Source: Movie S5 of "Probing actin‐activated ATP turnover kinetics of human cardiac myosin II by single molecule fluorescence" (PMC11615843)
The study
The authors purify small amounts of a human beta-cardiac myosin motor fragment (S1L, fused to eGFP) from C2C12 mouse myotubes, chemically cross-link it with EDC to rabbit actin filaments fixed on nitrocellulose-coated glass, and ask whether ATP turnover can be measured by single molecule TIRF microscopy.

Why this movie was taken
It belongs to the set-up of the assay. This is a cell-free preparation with wild-type S1L. The solution contains 5 nM Alexa 647-ATP and no competing non-fluorescent ("cold") ATP. The single grayscale panel shows Alexa 647 fluorescence: a bright spot is labelled nucleotide held close to the glass, while freely diffusing nucleotide adds to the background. Actin and eGFP are not shown in this channel. The field is 40 × 40 µm; 50 ms exposures, about 52 ms apart (19.3 frames per second), for about 1 min, shown in real time. No clock or scale bar is visible.

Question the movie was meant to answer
Where in the field does fluorescent ATP appear, how does the signal at each place change over time, and can individual events be told apart under these conditions?

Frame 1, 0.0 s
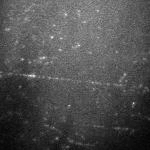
The system is a stripped-down cardiac motor: S1L heads of human beta-cardiac myosin, covalently tethered by EDC to surface-fixed actin, with Alexa 647-ATP as the only added nucleotide. In the normal cycle, a head binds ATP, hydrolyses it, and releases phosphate and then ADP, with actin speeding product release. The label stays with the nucleotide, so a spot could mark bound ATP, ADP-Pi or ADP, and it should vanish when nucleotide leaves or the dye bleaches. Cross-linking keeps each head beside actin, so the experiment asks whether binding and release can be followed at fixed sites. At 5 nM, each empty head should wait a long time for ATP, probably tens of seconds or more, but many heads on one filament could still give overlapping signals.

Already in this first frame, nucleotide is held near the glass. It lines up in a long, nearly straight, beaded track across the field and in shorter segments below it, as expected for motors along actin filaments or bundles, although actin is not imaged. One stretch of the long track is especially bright, probably several nucleotides too close to resolve. Isolated spots away from the tracks could be nucleotide on short filaments or stray motors, or stuck nonspecifically to the surface. One frame cannot separate these or reveal turnover.

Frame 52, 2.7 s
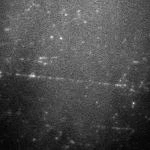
Labelled nucleotide is now coming and going at fixed places, so the field is exchanging it with solution rather than just holding a static load. One spot appears near the isolated pair by 0.4 s, is still there at 0.9 s and is gone by 1.4 s. A lone spot below the long track, present at the start, is lost by 0.4 s. Bleaching could explain losses, but the new spots need nucleotide to arrive. That fits heads binding ATP and later releasing product, although brief nonspecific sticking would look similar.

The long track keeps its line while its beads change in brightness and position, probably because different heads on the same actin are occupied at different times. With slow binding expected per head at 5 nM, this steady occupancy suggests many heads, so events overlap, especially at the persistently bright stretch. The isolated pair also persists: slow release, rebinding or stuck dye could each explain it.

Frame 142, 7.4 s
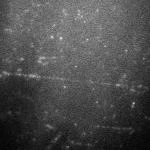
Nucleotide keeps exchanging along the same filaments, with no overall loss or build-up. The brightest stretch of the long track dims by 4.2 s, resolves into two neighbouring spots at 5.0 s and is spread along the filament by 7.4 s. Its brightness is therefore not a fixed load; several heads probably fill and empty there in overlapping turns. The small hooked cluster above it also keeps its outline while its beads vary.

Off the tracks, single visits are easier to separate. Nucleotide lands beside one member of the isolated pair at 4.2 s for only about 0.2 s, close to actin-activated cardiac turnover in bulk (about 8 per second for S1, PMC9691020). Another spot farther out arrives near 2.9 s, brightens near 4.6 s and is gone by about 6.3 s. That hold of over 3 s is too long for fast product release. A poorly activated head is possible, but so is nucleotide stuck to a head outside its active site, which in skeletal myosin lasts a few seconds (PMC7806905).

The pair itself stays lit throughout. If each is one dye, bleaching is slow enough that the brief losses more likely reflect nucleotide leaving.

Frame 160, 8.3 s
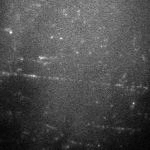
Nucleotide is still being exchanged along the same filaments, and two sites now gain label. On the long track, the stretch that was spread out at 7.4 s gathers into one compact bright spot by 7.7 s, holds through 8.1 s and broadens slightly by 8.3 s. In the hooked cluster, the upper arm brightens from 8.0 to 8.1 s and stays bright, while the lower arm changes less. Heads there have probably bound fresh nucleotide, but overlapping neighbours hide the individual steps.

Away from the tracks, visits differ in length. Two lone spots near the long track, one above and one below it, are gone by 7.5 s, whereas the isolated pair persists. Free nucleotide would blur within a 50 ms exposure, so even brief sharp spots were held at the surface, by a head turning over quickly or by weak sticking. A bright spot beside a faint outlying patch is new since 8.1 s; its lifetime is not yet known.

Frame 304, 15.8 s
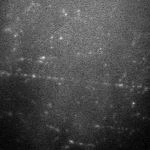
Labelled nucleotide keeps turning over on the same filaments, and one filament gains label strongly: near the bottom of the field, its bright end roughly doubles in signal between 8.3 and 15.8 s, probably as several heads there bind nucleotide faster than they lose it. On the long track, signal at one place weakens and spreads by 10.8 s, is sharp and bright at 12.1 s, weaker at 13.3 s and compact again at 15.8 s. One head at 5 nM should rarely rebind ATP that soon, so several heads within one unresolved spot probably take turns. On the short lower filament, occupancy shifts from one end at 8.3 s to the other by 13.3 s; as the actin is fixed, this more likely means different heads filling than a motor travelling.

Site behaviour differs widely. The bright visitor beside the faint patch stays only about 0.1 to 0.2 s. The isolated pair dims near 12 s; one member recovers within a second, while the other stays at about two-thirds of its former brightness, so it probably carried more than one dye. Another spot below the long track never goes dark, suggesting slow release, stuck dye or rapid replacement. Lone visits can be told apart; track events still overlap.

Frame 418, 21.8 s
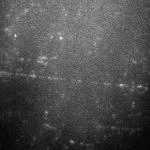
Nucleotide keeps exchanging on the same filaments without net loss, and one off-track site now shows a full off-and-on sequence. Left of the isolated pair, a spot lit at 15.8 s is missing at 16.8 to 18.8 s, then back in the same place at 19.8 s and still bright at 21.8 s. Permanent bleaching cannot explain that without new nucleotide arriving. Yet a lone head should rarely refill within about 3 s at 5 nM, so neighbouring heads or blinking of Alexa 647, which is known to enter dark states, are both plausible.

On the long track, the compact spot holds at each sampled time to 19.8 s, then weakens by 20.8 s. Label also appears in the track's sparse middle at 19.8 s, suggesting that actin continues there with few occupied heads. In the hooked cluster, the upper arm loses its dominance by 18.8 s, and label outlines a near-ring by 21.8 s, probably heads filling along curled or crossing actin. The isolated pair persists.

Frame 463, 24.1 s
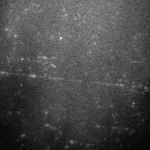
Labelled nucleotide keeps exchanging on fixed actin, and losses differ in speed. At the far end of the long track, one bright bead halves within about 0.3 s by 22.1 s, while its neighbour fades over nearly a second, to about 22.6 s; both stay weak through 24.1 s. The abrupt drop could be product release or bleaching, and the slower one suggests several nucleotides leaving in turn. On the track near the hooked cluster, a compact spot brightens by 22.1 s and persists, so nearby heads have probably filled.

The cluster's near-ring fades from 23.0 s, its lower arm more than its upper. Just beyond it, one bead gains label gradually from about 22.5 s and a second lands beside it abruptly near 23.8 s, making a close double spot at 24.1 s, probably fresh nucleotide on adjacent heads.

Off-track, two visits are very short: one site is clearly lit only at 22.6 s, another, above the isolated pair, only around 23.7 s. Each lasted about 0.2 s or less, a timescale shared by actin-activated release, weak sticking and dye blinking. The dimmer pair member flickers but does not clearly go dark, so its small dips should not be counted as separate binding events.

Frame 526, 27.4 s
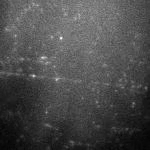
Nucleotide keeps exchanging at the same actin-linked sites, and neighbouring sites change independently. The compact spot on the long track weakens at 25.2 s, is only a smear at 25.8 s, and is sharp again from 26.3 s, while the right member of the isolated pair dims near 25 s but turns bright by 25.8 s and stays so. The mismatch at 25.8 s argues against a shared focus or illumination shift. The track probably refills through neighbouring heads. The pair member's graded brightness suggests more than one dye; a second nucleotide could be landing there.

The double spot beyond the hooked cluster loses one bead by 24.6 s, and the remaining bead nearly doubles for about 0.3 s around 25.0 s, as if another nucleotide landed there briefly. Next to the pair, a separate visit near 25.7 s lasts about 0.3 s. Farther along the track, a bright spot appears at 27.4 s, consistent with fresh binding.

The site left of the pair now flickers. It darkens for only about 0.2 s near 24.4 s, and again around 25.7 and 26.3 s, with label back in between. At about 40 s expected per refill (from the skeletal actomyosin rate in PMC7806905), one head could hardly reload in such gaps, so dye blinking or several nucleotides at one place are likelier.

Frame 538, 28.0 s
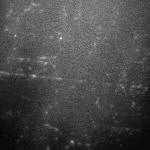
Some held nucleotide now leaves within a few tenths of a second, close to the timescale expected for actin-activated cardiac turnover. The new spot on the long track at 27.4 s has collapsed into a faint line by 27.5 s, so its bright phase lasted no more than about 0.2 s. A short streak appears slightly farther along by 27.9 s, probably nucleotide on neighbouring heads, since rapid refilling of one head is unlikely at 5 nM. Above the beads that lie left of the hooked cluster, an off-track visit near 27.4 s appears abruptly, holds steady for about 0.3 s and ends just as abruptly. Fast product release fits both, but bleaching, blinking or weak sticking could look the same.

Other sites hold longer. The bright pair member persists, and the already labelled end of the filament near the bottom of the field sharpens and brightens by 27.5 s and stays lit. Label spreads to the second end of the short lower filament, while the hooked cluster's lower arm gains a bead as its upper arm weakens, consistent with staggered occupancy of separate heads.

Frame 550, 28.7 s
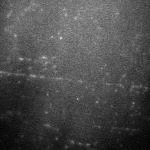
Labelled nucleotide is redistributing among heads on the same filaments within tenths of a second. On the long track, the compact spot resolves into two adjacent beads at 28.1 s and is an elongated patch by 28.6 s, with another bead beside it; farther along, a sparse stretch gains a thin labelled line by 28.6 s. Several heads along that actin have probably bound nucleotide. The hooked cluster's lower arm dims by 28.6 s while its upper arm stays bright.

Off-track, a lone spot below the long track arrives near 28.4 s and is still lit at 28.7 s, a cleanly separable arrival whose end is not yet seen. The spot near the bottom fades as its neighbours stay lit, so its latest bright period was brief.

The intermittent site left of the pair fades out by 28.3 s and reappears only as a flash of about 0.1 s at 28.6 s. One head at 5 nM would hardly reload after so short a gap, so this favours dye blinking, several heads or weak sticking there. The bright pair member persists.

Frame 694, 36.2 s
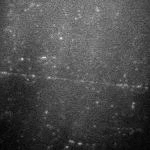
Nucleotide exchange continues on the same actin, and some new arrivals stay for seconds. Just below the long track, a spot turns on abruptly near 29.6 s and is still lit, though weakening, at 36.2 s. Near the bottom of the field, a second part of the filament fills from almost nothing at 30 s to one of the brightest places by 36 s, climbing unevenly, probably as several heads bind. By contrast, the lone arrival of 28.4 s has left by 28.8 s, a clean visit of about 0.4 s.

The bright pair member has now held label for all 36 s without going dark. One continuous hold would better match basal, unactivated turnover, which takes tens of seconds in bulk, or stuck dye; prompt replacement at a site with several nucleotides is also possible. Its left neighbour falls to near background by 33 s and then recovers only weakly, so that loss is local.

On the long track, the elongated patch narrows by 31.2 s, peaks near 34.9 s and weakens, while a labelled stretch just beyond it empties by about 34 to 36 s. The far end fills from 33.7 s. The hooked cluster's lower arm brightens briefly at 33.7 to 34.9 s. Heads are probably filling and emptying separately along each filament.

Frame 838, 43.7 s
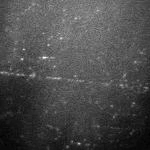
Labelled nucleotide keeps turning over on the same actin, and heads along the long track refill in a new pattern. The stretch with a single bead at 36.2 s is a longer, brighter run by 43.7 s, while the beads at the track's far end have weakened by 39.9 s. These changes oppose each other, so heads probably fill and empty locally rather than the whole track gaining or losing nucleotide. The gap just before the refilled stretch, about 2 µm long, is now almost dark. It carried label for the first 30 s, so its actin is probably intact; its heads have emptied without refilling, by chance or because some have stopped binding.

The short, bright segment above the track never empties, but its label spreads, splits into two patches at 41.2 s and gathers again, as expected for several overlapping heads.

Off-track, an isolated bright spot stays lit while a fainter neighbour less than 2 µm away shows for about 0.5 s near 38.9 s. Near the short segment, one visit turns on at 38.7 s and off at about 39.5 s, and two more around 39.9 s last only about 0.1 s each. So visits range from one or two exposures to nearly a second; the longer ones could be slower turnover or sticking, and the shortest could be fast release, weak sticking or blinking.

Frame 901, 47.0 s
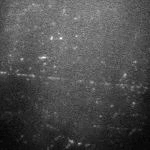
Nucleotide still turns over on the same actin, and one head-rich spot loads and unloads within a second or two. Where the long track meets its dark gap, diffuse label at 43.7 s becomes a bright, compact spot by 44.3 s, dims at 44.8 s and is weak by 45.3 s. That peak lasted under about 1.6 s. A modest bead is back by 46.5 s, probably through neighbouring heads; the gap stays nearly empty.

Off-track, a site about 2.5 µm left of a persistently lit spot is barely above background at 45.3 s, faint at 45.9 and 46.5 s, then bright and elongated at 47.0 s. A stepped gain that also changes shape suggests a second nucleotide landing on an adjacent head, although dye brightness fluctuation could contribute.

Visits elsewhere are brief: two spots lit at 43.7 s are gone by 44.3 s, and another shows only at 45.9 s, so it lasted under about 1.2 s. Two lone spots flanking the short segment stay lit at every sample, so slow release, stuck dye and unseen exchange remain possible.

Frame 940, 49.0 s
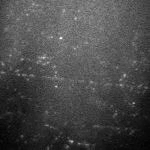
Nucleotide still comes and goes at fixed sites, and one step-like event now shows both its rise and fall. The site left of the persistently lit spot, bright and elongated at 47.0 s, is back to a faint spot by 47.3 s, so the extra label stayed about 0.7 s. That fits a second nucleotide landing and leaving while another remained, with actin-activated release one possibility; bleaching or blinking could also explain the drop. The persistent spot stays bright.

On the long track, the nearly continuous run before the dark gap breaks into separate beads by 48.0 to 48.4 s, probably as some heads empty. The short segment above it stays bright until 48.7 s, then dims and is beaded at 49.0 s, with weaker label beside it. The end of the filament near the bottom of the field meanwhile grows much brighter, so heads there are probably gaining label as others lose it.

Two neighbouring sites beneath the short lower filament light up by 48.0 s; the first holds for about 1.0 s, the second for about 0.5 s, and both are dark by 49.0 s. Below the long track, one site is lit from 47.2 s onward with dips of only 0.1 to 0.2 s, more like blinking or noise on one held nucleotide than one head releasing and refilling.

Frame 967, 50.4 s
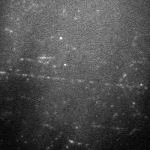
Labelled nucleotide continues to exchange on fixed actin, and several off-track visits now begin or end within a few tenths of a second. The site below the long track, lit at 49.0 and 49.3 s, is empty by 49.5 s. A lone spot well above the track appears only at 50.0 s, so it lasted under about 0.5 s. Another, to the right of the short segment, is bright at 50.4 s but absent at 50.2 s, and its end is unseen. Actin-activated release could explain such short holds, as could weak sticking or blinking. The persistent spot stays bright, so slow release or stuck dye remains possible there.

The short segment's bright patch lengthens by 50.2 s, probably as adjacent heads fill. On the long track, a thin line beyond the beads strengthens by 49.5 s, and a bead stands out on it from 49.7 s. Label now nearly spans the track, so its earlier dark gap more likely reflects few occupied heads than broken actin.

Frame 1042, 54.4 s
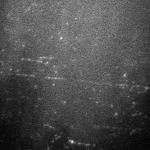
Labelled nucleotide is still exchanging on the same actin, and changing occupancy now reveals how the filaments lie. In the short segment, the upper line is brightest at 50.4 s, a lower bead stands out by 51.1 s, and by 54.4 s label traces a lower line running back to the beads on its left. Two closely spaced filaments therefore fit better than my earlier single segment with overlapping heads.

On the long track, one stretch becomes a bright run from 53.1 s while the middle thins to a faint line. Just before that run, label present at 51.1 s is almost absent by 53.7 s, so such a gap can reflect empty heads on intact actin.

The spot right of the short segment is gone almost at once, a visit of about 0.1 s that release, bleaching, blinking or weak sticking could end. Below the track, by contrast, one site turns on abruptly near 51.4 s, holds steady and turns off abruptly near 52.5 s. Such a single on-and-off step is what one nucleotide binding and leaving should look like, but its 1.1 s hold is several times longer than typical actin-activated turnover. The persistent spot stays lit.

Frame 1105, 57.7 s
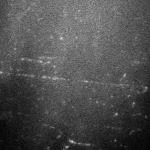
Nucleotide is still exchanging among heads on fixed actin, and two spots on the long track stand out clearly enough to time. Near the near end, a spot brightens from 54.4 to 54.9 s and then fades to about half without emptying, so several nucleotides probably share it. About 3.5 µm along the same stretch, another rises and falls between about 55.9 and 56.3 s, doubling the local signal for 0.4 s over label that remains. Extra nucleotide landing and leaving fits both, though bleaching or blinking could contribute. The middle of the track regains label by 56.0 s and carries a compact bead near 57.7 s, supporting intact actin with sparsely occupied heads.

Above the track, both lines of the former short segment still show at 57.7 s, strengthening the two-filament reading.

The persistent spot gains a close neighbour for only about 0.1 s at 56.0 s. Its faint left partner flashes equally briefly at 54.9 and 56.0 s over a weak steady signal, which looks more like dye fluctuation or fleeting sticking than one head refilling at 5 nM. Well-spaced visits can be followed, but dense track events still overlap.

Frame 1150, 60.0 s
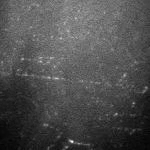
After a minute, heads on the same actin are still exchanging labelled nucleotide. The compact bead mid-track at 57.7 s lasts only about 0.3 s and is gone by 58.1 s. The far-end line there thins away while beads form nearer the middle by 60.0 s, as expected if separate heads empty and fill. The bead at the track's near end fades more gradually, from bright at 58.1 s to a faint smear by 60.0 s, probably several nucleotides leaving in turn. On the short lower filament, occupancy shifts back to its other end from 58.1 s. The filament near the bottom of the field is now among the brightest structures and carries about twice the label it had at the start, so some actin has gained nucleotide while other stretches have lost it.

Off-track, one visit is clearest around 58.1 s and lasts about 0.5 s. The persistent spot dims at 58.1 s, recovers near 59 s and weakens again; such graded changes suit overlapping nucleotides or dye fluctuation better than one steady dye.

Without cold ATP, isolated visits can be distinguished, but crowded filaments blend many heads' cycles, and spot loss alone cannot prove product release.

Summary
S1L heads of human beta-cardiac myosin are cross-linked beside fixed actin, so Alexa 647-ATP can bind them at fixed sites. A spot lasts while ATP, ADP-Pi or ADP stays bound, or until the dye bleaches or darkens. From 0.0 s, labelled nucleotide lined up in a long beaded track, as expected for heads along actin, and in shorter segments and scattered spots. Over the minute these outlines stayed, without drift or a change in background, while occupancy within them shifted. The long track carried about a fifth less label at the end, mostly from its near part, where one 2 µm stretch emptied by about 35 s and was partly relabelled near 50 s. The filament near the bottom of the field instead doubled its label. Local gain and loss, rather than uniform bleaching, therefore dominate, and new nucleotide kept arriving. Most isolated visits lasted about 0.2 s or less, some a second or more, and two bright off-track spots never went dark.

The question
The movie answers partly. Where: labelled nucleotide appears mainly in lines and clusters consistent with actin-bound heads, plus scattered sites (0.0 to 60.0 s), though without the actin and eGFP channels their identity is inferred. The caption of the related movie with 500 nM cold ATP attributes some binding there to S1L adsorbed directly to the surface, and most label in it appears as separate spots rather than near-continuous lines. How it changes: sites brighten, dim, go dark and relight; 27.4 to 27.5 s shows an abrupt loss, 28.4 to 28.8 s a whole short visit, 51.4 to 52.5 s a clear on-and-off step, and 46.6 to 47.3 s a step up and down. Can events be told apart: yes for isolated visits, of which roughly 330 stand out, about 60% lasting 0.2 s or less and about 10% a second or more, but rarely on crowded filaments, where neighbouring heads overlap (7.4, 28.7, 60.0 s). The shortest visits span only one or two exposures, and a disappearance cannot by itself be called product release.

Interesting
1. A spot below the long track's far half, and the right member of the isolated pair, stay lit from 0.0 to 60.0 s. The first loses almost half its brightness between 16 and 21 s and later partly recovers, so it is probably more than one dye. Basal-like turnover by poorly activated heads, repeated refilling or stuck dye could hold it. Confidence in the persistence is high, in the cause low. A cold-ATP chase, eGFP overlay and a no-myosin control would separate these.

2. Fast cycling alone probably cannot keep the bright stretches lit. At the Alexa-ATP binding rate of skeletal actomyosin (4.7 per µM per second, PMC7806905), a head waits about 40 s at 5 nM; if it then released within about 0.2 s it would be labelled about 0.5% of the time. One resolvable spot on a single filament holds roughly 100 actin subunits, so lasting, multi-dye signals suggest slow release, bundled actin or nucleotide bound outside the active site, which stays 2 to 5 s on skeletal myosin (PMC7806905). Confidence is moderate. Blocking active sites with vanadate and cold ATP would test the last.

3. One site left of the pair is dark for 2.6 s (16.9 to 19.5 s) and later for only 0.2 s (24.3 to 24.5 s) before relighting. The short gaps favour blinking or several nucleotides over one head refilling; confidence is moderate. Varying Alexa-ATP should change gaps set by binding, varying laser power or photoprotectants those set by blinking, and eGFP bleaching steps would count heads.

